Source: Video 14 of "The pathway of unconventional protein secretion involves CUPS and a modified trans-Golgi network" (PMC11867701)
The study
The authors starve yeast in 2% potassium acetate, which triggers secretion of proteins lacking a signal sequence. They ask which membranes and trafficking proteins are involved in forming CUPS, a starvation-induced compartment marked by Grh1, using mutants, secretion assays and live imaging.

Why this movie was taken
It is one of several 3D time-lapses of CUPS together with Drs2, a lipid flippase of the trans-Golgi network. Living cells carry Grh1-2xmCherry (magenta, marks CUPS) and Drs2-3xGFP (green), and were starved for 1 h. The caption says "the same cell as in Video 4", but Video 4 is a Grh1-only movie; Video 13 is probably meant, so strain, colours and starvation time are taken from Video 13 and its figure. Single panel: super-resolution spinning-disk confocal (SCLIM) stacks, deconvolved and shown as a 3D perspective view with a grid (1 unit = 0.528 µm). One time point every 10 s, played at 20× speed; about 16 distinct images, so roughly 2.5 min. No clock is printed.

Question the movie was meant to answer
What do the Drs2-labelled structures look like, and where are they relative to the Grh1-labelled structures over time?

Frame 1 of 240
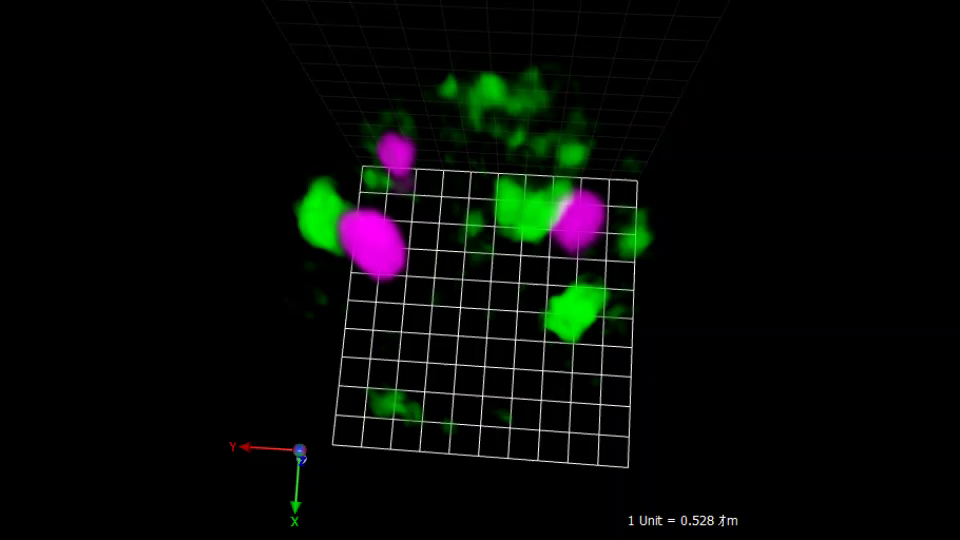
A budding yeast cell starved in potassium acetate has gathered Grh1, its GRASP-family protein, into a few large bodies, the CUPS. Earlier work places Grh1 at ER exit sites and the early Golgi in growing cells, and links CUPS to the export of proteins that lack a signal sequence, such as Acb1. Drs2 marks the trans-Golgi network, where it flips phosphatidylserine to the cytosolic leaflet and helps vesicles form. Yeast Golgi cisternae are scattered and mature individually, so Drs2 normally appears as separate, short-lived compartments. The movie asks whether these late-Golgi membranes stay apart from CUPS, touch them or become part of them.

After about an hour of starvation, CUPS are already assembled: three compact, smooth Grh1 bodies, the largest roughly a micrometre long. Drs2 occupies several irregular, lobed compartments of similar or larger size, plus many fainter fragments, which are probably small cisternae or vesicle clusters. Two CUPS lie against a large Drs2 compartment, one with a thin band of overlap at the boundary, yet each marker keeps its own territory. Another large Drs2 compartment has no Grh1 partner. Because this is a projected 3D view, apparent contact could partly reflect depth, and one time point cannot show whether the pairing lasts.

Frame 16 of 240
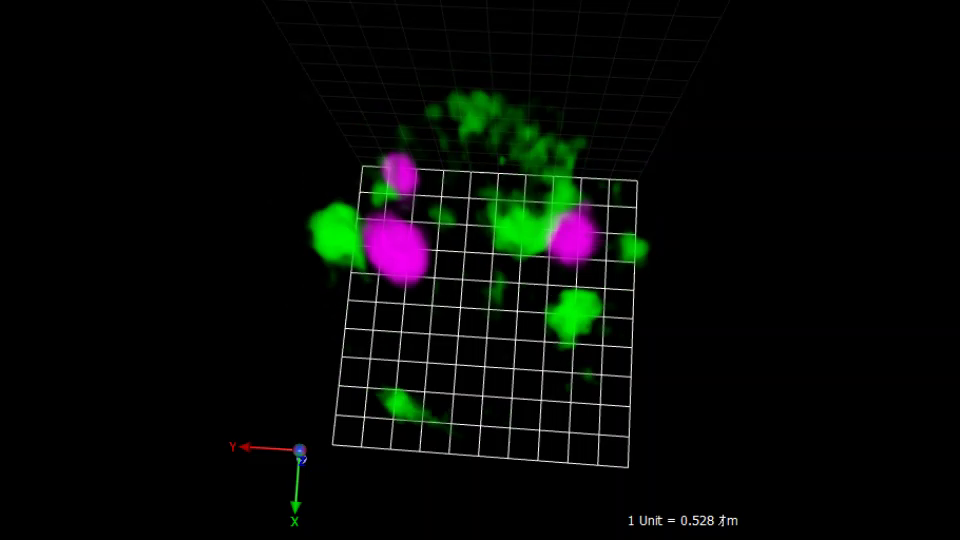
About 10 s later, the CUPS persist as the same three compact Grh1 bodies, while the Drs2 membranes around them remodel. This contrast fits a stable Grh1 compartment beside a more dynamic trans-Golgi. All the large bodies, including the solitary Drs2 compartment, shift together by roughly 0.6 µm, mostly in depth, so the whole cell has moved or settled under the microscope. The shared movement of each CUPS-Drs2 pair is therefore no evidence for a physical tether. What does carry information is that neither pair came apart: the largest CUPS still borders its Drs2 neighbour, their centres about 1 µm apart as before, and the second pair keeps its narrow overlap along one edge.

The Drs2 compartment of the second pair now extends an arm past its CUPS toward a chain of fragments that was more scattered before; fusion, tubulation or simple clustering could each produce this. The smallest CUPS now has a brighter Drs2 fragment against it, with faint overlap along one side. The large solitary Drs2 compartment changes its outline and gains no Grh1, and a smaller, distant Drs2 structure brightens and draws out a thin tail.

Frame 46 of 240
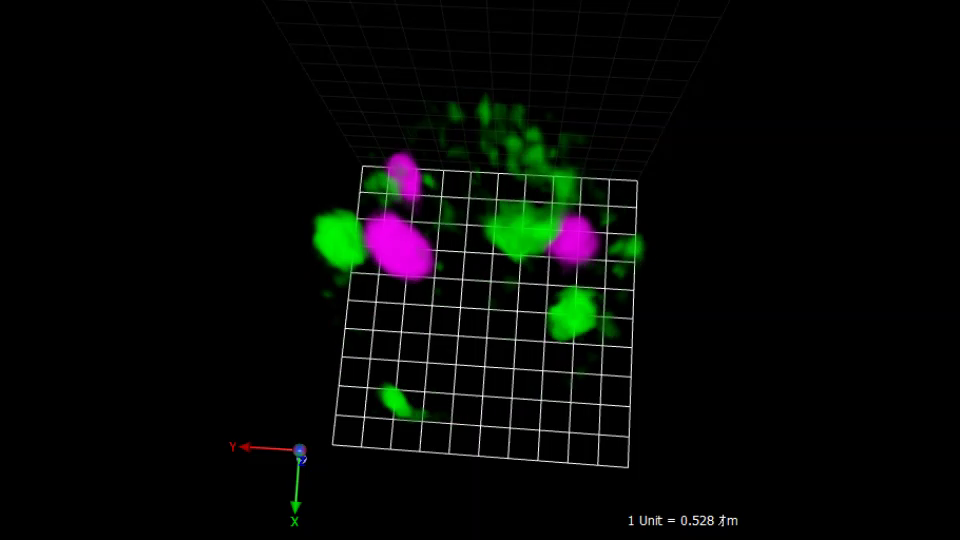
Over about 20 s the two large CUPS-Drs2 pairs hold together while the small Drs2 membranes around them reorganise, so proximity now outlasts several rounds of trans-Golgi remodelling. The largest CUPS rounds up and then elongates again with its Drs2 neighbour still alongside. The second CUPS tilts and returns to a rounder outline, its overlap with Drs2 still confined to the shared edge. Neither body visibly splits or takes Drs2 throughout. These reversible shape changes suggest a deformable compartment, although rotation could produce them too.

The Drs2 arm beside the second CUPS persists, but its link to the fragment chain loosens and the chain breaks into separate puncta. That favours transient clustering over stable fusion. The fragment beside the smallest CUPS dims and spreads, and another punctum appears on its opposite side, so this contact looks more changeable. Vesicle budding, cisternal turnover or movement in depth could explain these changes; Drs2's flippase activity itself is not reported here.

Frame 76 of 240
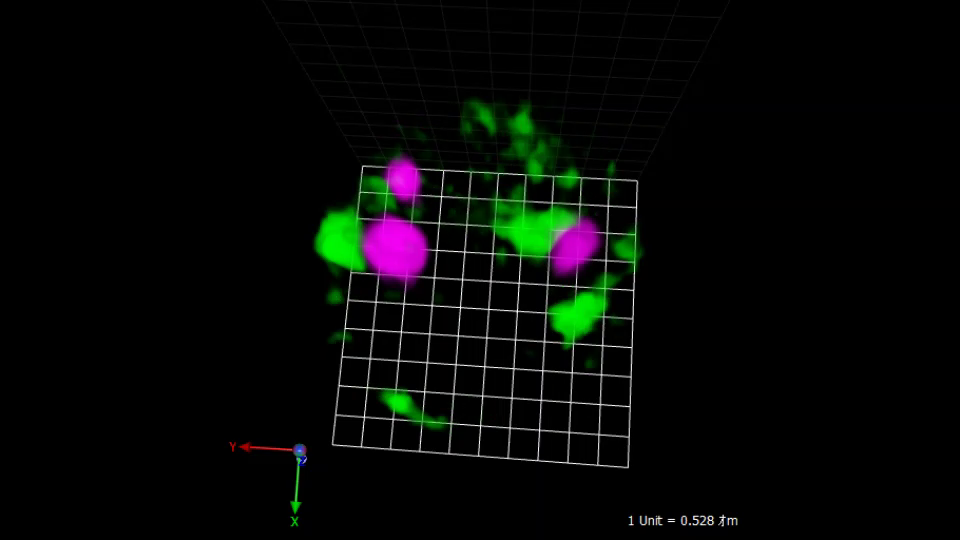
The trans-Golgi membranes keep reshaping over these 20 s, while all three CUPS stay whole and Grh1-rich. The Drs2 arm beside the second CUPS thins and then disappears, leaving a separate punctum where it had reached. The parent compartment becomes brighter and more compact. Retraction, scission or rotation out of view could each explain this, so the arm was a transient extension rather than a lasting bridge. Overlap at that CUPS strengthens midway and then shrinks to one corner, as expected if two surfaces shift against each other rather than mix.

Drs2 membranes far from any CUPS remodel too. The solitary compartment sends a projection toward a peripheral fragment, and another elongates into a tailed structure over 1 µm long, probably by tubulation or by joining small puncta. Such remodelling therefore does not require contact with CUPS. The largest CUPS becomes rounder with its Drs2 neighbour still alongside, whereas the smallest gains and then loses most of its Drs2 overlap, supporting a looser association there.

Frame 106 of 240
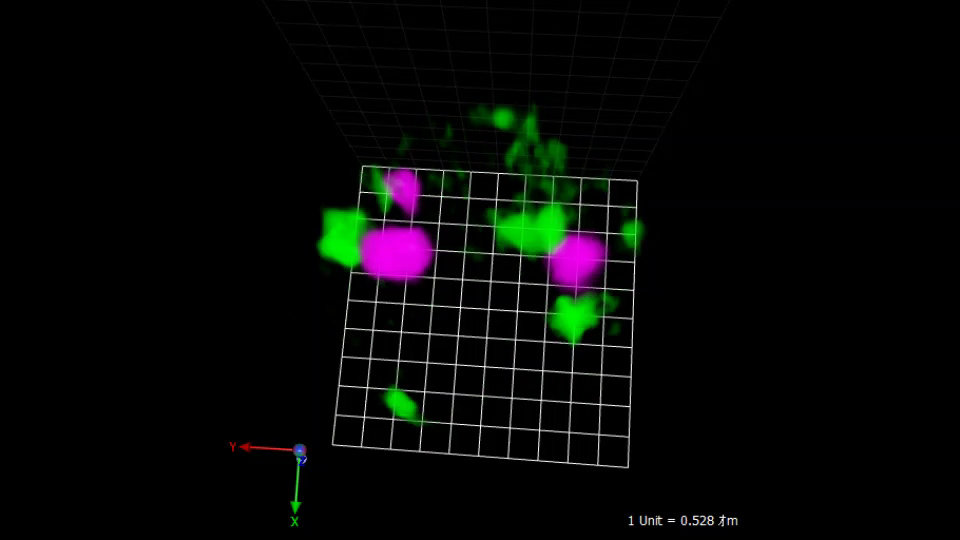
The trans-Golgi keeps extending and withdrawing membrane beside CUPS, while each CUPS keeps the neighbour it had. The second CUPS rounds up, looks larger, and drifts until its outline almost meets that of the solitary Drs2 compartment. This is not an encounter: seen from the side, the two lie about 3 µm apart in depth, so they only line up along the viewing direction. Its original partner, by contrast, sits at the same depth and still touches it, which makes that pairing a real neighbourhood. The larger profile of the CUPS could be a flat body turning as easily as Grh1 recruitment.

The original partner sends an arm past this CUPS toward the fragment cluster. About 10 s later the arm is gone and a bright lobe sits at the CUPS-facing side, as if membrane had retracted or joined the compartment. Elsewhere, the solitary compartment loses its projection and the distant tailed structure shortens, so these extensions last only tens of seconds. The largest CUPS flattens with its Drs2 neighbour still against it, and the smallest becomes wedge-shaped against a Drs2 strip; neither fills with Drs2.

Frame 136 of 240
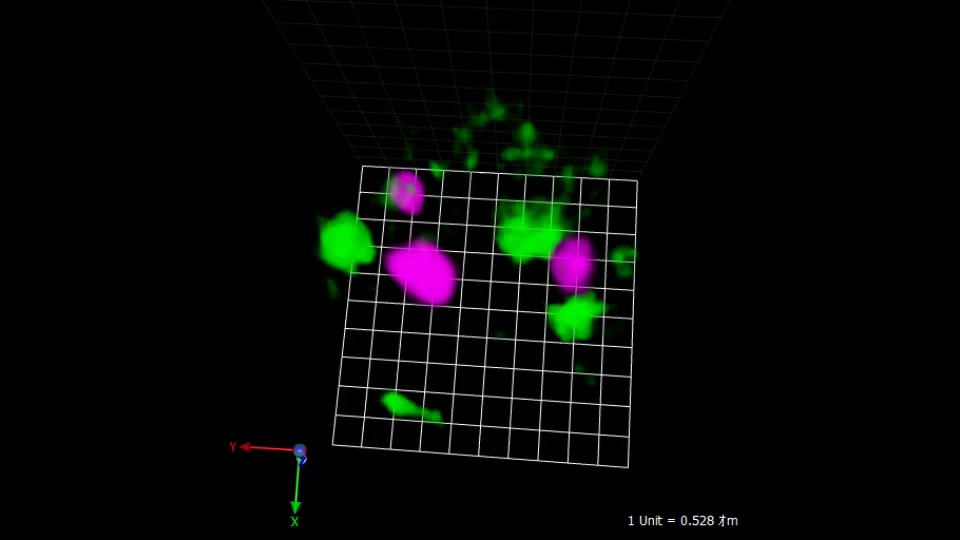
The largest CUPS comes away from its trans-Golgi neighbour, showing that this pairing is separable. The CUPS first becomes two-lobed, still close against the Drs2 compartment, then draws back into a single oval about 0.4 µm from where it began. Its neighbour barely moves, and a gap of roughly 0.2 µm opens that is visible from the side as well as from above. Whole-cell drift would not do this, so any tether is probably loose or reversible. The two lobes never divide, consistent with a deformable or turning body.

The second CUPS stays against its original partner. Their overlap brightens, then nearly vanishes although the edges still meet, as expected from two surfaces shifting against each other. The solitary Drs2 compartment remains deep below this CUPS, so changes in the apparent space between them say nothing about contact. At the smallest CUPS, the neighbouring Drs2 membrane first pulls aside; about 10 s later a Drs2 patch shows within the Grh1 outline. Seen from the side, the patch lies along one face of the CUPS, which favours a vesicle or cisterna resting on its surface rather than one inside it. Meanwhile, the distant Drs2 structure regrows its tail without any CUPS nearby.

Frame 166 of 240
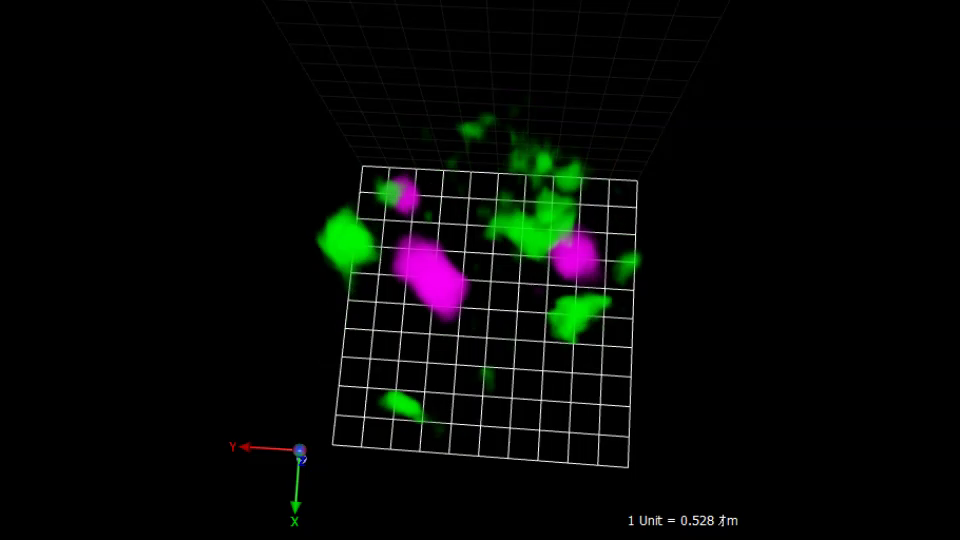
The largest CUPS stays apart from its former trans-Golgi neighbour for another 20 s, so the separation was not a momentary fluctuation. The Grh1 body stretches slightly into a rod about 1.1 µm long without dividing, while the gap to the Drs2 compartment widens slightly. A flat body turning edge-on could look similar.

The second CUPS keeps contact with its original partner, which opens from a compact mass into two arms. One arm runs past the CUPS toward brighter, more clustered fragments, perhaps by tubulation or by cisternae gathering and fusing. Overlap returns only at the shared corner, so extensive Drs2 remodelling still leaves this CUPS distinct.

At the smallest CUPS, the Drs2 patch moves to straddle one edge. From the side it abuts the CUPS at one end rather than sinking into it, which favours a neighbouring membrane over one enclosed by Grh1. The distant tailed structure dims, then brightens as its tail shortens, again without CUPS contact.

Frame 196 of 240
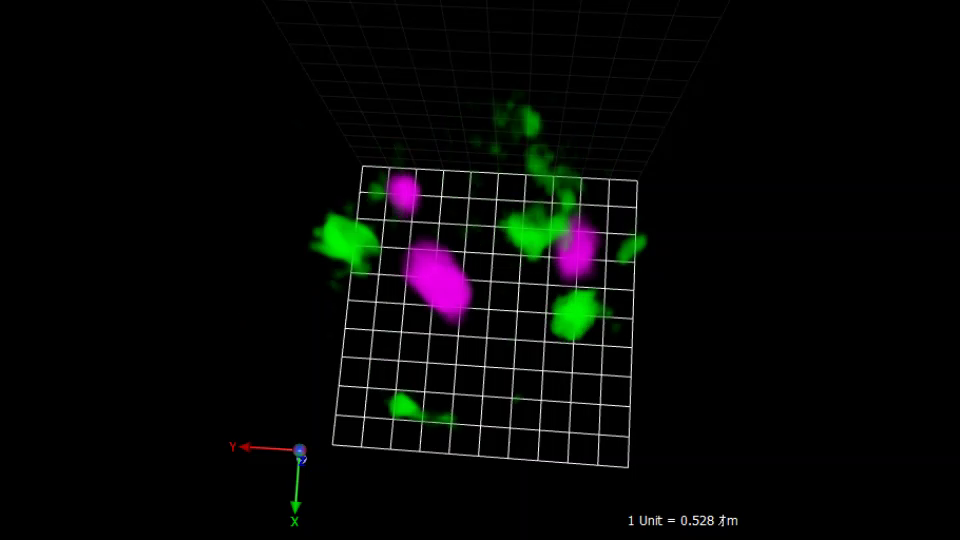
The smallest CUPS parts again from its Drs2 neighbour, so this association is reversible within tens of seconds. Grh1 first looks like a crescent around the Drs2 spot, but from the side the spot lies about 0.6 µm toward the viewer with a dark gap between them; the crescent is therefore mostly a body partly hidden behind the spot rather than one moulded around it. The spot then dims and sits to one side while the CUPS shows its full oval. The largest CUPS stays whole as its gap from its former partner widens to roughly 0.4 µm.

Only the second CUPS keeps its partner, with overlap still at one edge as it elongates. That partner's arm narrows into a curved, tube-like link to a Drs2 meshwork with ring-like profiles, perhaps fenestrated or curved cisternae. About 10 s later the link looks beaded and the meshwork has partly scattered, consistent with tubule breakup or vesiculation, or with separate cisternae briefly aligning.

The distant tailed structure almost vanishes and returns within 20 s in nearly the same place. It fades from every viewing angle, so movement in depth within the cell does not explain it well; Drs2 membrane dispersing into pieces too faint to see and gathering again, or a brief excursion out of the imaged volume, remain possible.

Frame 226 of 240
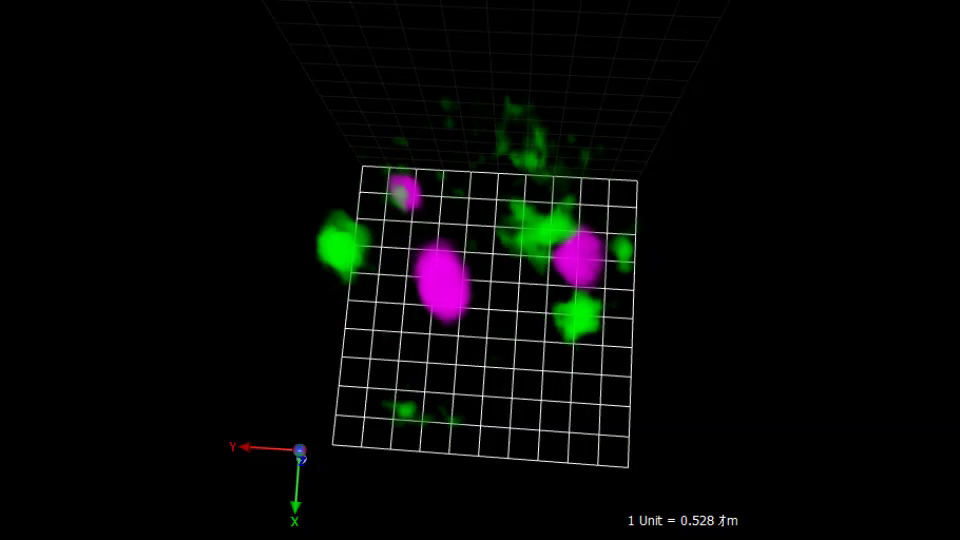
The smallest CUPS regains a trans-Golgi neighbour, so its contact is intermittent and its separation did not last. Drs2 fragments first collect along its outer side, some still clear of it. About 10 s later, a spot overlaps it and Grh1 again looks like a crescent; from the side the spot abuts the face of the CUPS nearest the viewer, so this is two membranes touching or closely stacked rather than one enclosing the other. The second CUPS rounds up against its original partner, their overlap shrinking to a bordering edge. Its outline again approaches that of the solitary compartment, which still lies about 3 µm deeper.

The partner branches and then spreads into a looser, perforated mass as its link to the meshwork is lost. The meshwork briefly gathers, then opens into a faint ring, consistent with fenestrated cisternae or dispersing vesicles. The distant Drs2 structure dims and fragments once more. The largest CUPS stays whole and changes orientation, remaining roughly half a micrometre clear of its former partner. Across these encounters, no CUPS takes on Drs2 throughout, supporting neighbouring but distinct compartments.

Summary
In a yeast cell starved for about 1 h, Grh1 is held in three long-lived CUPS while Drs2-bearing trans-Golgi membranes remodel around them. CUPS are linked by other work to unconventional secretion; no cargo or export is visible here. At 0 s, the two larger CUPS lie against large Drs2 compartments, and a third large Drs2 compartment stands alone. In the first 10 s the whole cell shifts by roughly 0.6 µm. From 10 to 70 s, Drs2 arms extend and withdraw and fragments cluster and scatter, both beside CUPS and far from them. By about 90 s, the largest CUPS has left its Drs2 neighbour. It appears as a rod about 1.1 µm long at 110 s and is an oval roughly half a micrometre clear of that neighbour at 150 s. The second CUPS keeps its original partner throughout; its outline approaches the solitary compartment, but the two stay about 3 µm apart in depth. The smallest CUPS repeatedly gains and loses Drs2 contact. No CUPS visibly divides, disperses or fills with Drs2.

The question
The movie answers this partly. Drs2 marks several large, irregular compartments, some lobed, tailed or perforated, plus many small fragments; Grh1 marks three smoother, compact bodies. They are mostly separate but often adjacent, with overlap limited to edges or small spots (frames 1, 46, 166, 226). Proximity is variable: one pair lasts throughout, one separates (frames 106 to 166), and one is intermittent (frames 166, 196, 226). Some large Drs2 compartments have no steady CUPS partner. This view alone can mislead about depth, but the same cell seen from above and from the side (Videos 13 and 15) confirms that both large pairs start out adjacent, that one separates, and that the solitary compartment never comes near the second CUPS. Light microscopy still cannot distinguish membrane contact from a gap below its resolution, nor show whether Drs2 membranes helped build the CUPS before imaging.

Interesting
1. The large Drs2 compartments all persist for at least 150 s. In growing yeast, late-Golgi compartments marked by Sec7 appear and disappear with lifetimes of a few minutes [PMC6703704], so this window is too short to show slower turnover, although persistence of every large compartment hints at it. I am confident they persist and unsure whether starvation is the reason. Longer two-colour imaging of Drs2 with an early-Golgi marker, in fed and starved cells, would test this.

2. The three CUPS differ in how durably they neighbour Drs2. This could reflect a tether on some CUPS or chance crowding. Separation of one pair is certain in this cell, since it is seen from three directions; a tether is speculative. Contact lifetimes measured in 3D across many cells, against randomised positions and in tether-candidate mutants, would help.

3. The smallest CUPS looks like a crescent around a Drs2 spot at about 120 and 150 s, but the spot lies toward the viewer, clear of it the first time and touching it the second. The movie therefore gives little support for Grh1 cupping a Drs2 membrane. Electron microscopy shows a sheet-like saccule engulfing Grh1 membranes after about 2.5 h of starvation [PMC4868542]; whether Drs2 membranes touching CUPS earlier contribute to it is unknown, and my confidence in any link is low. Correlative electron tomography of Drs2-CUPS contacts across starvation times would test it.

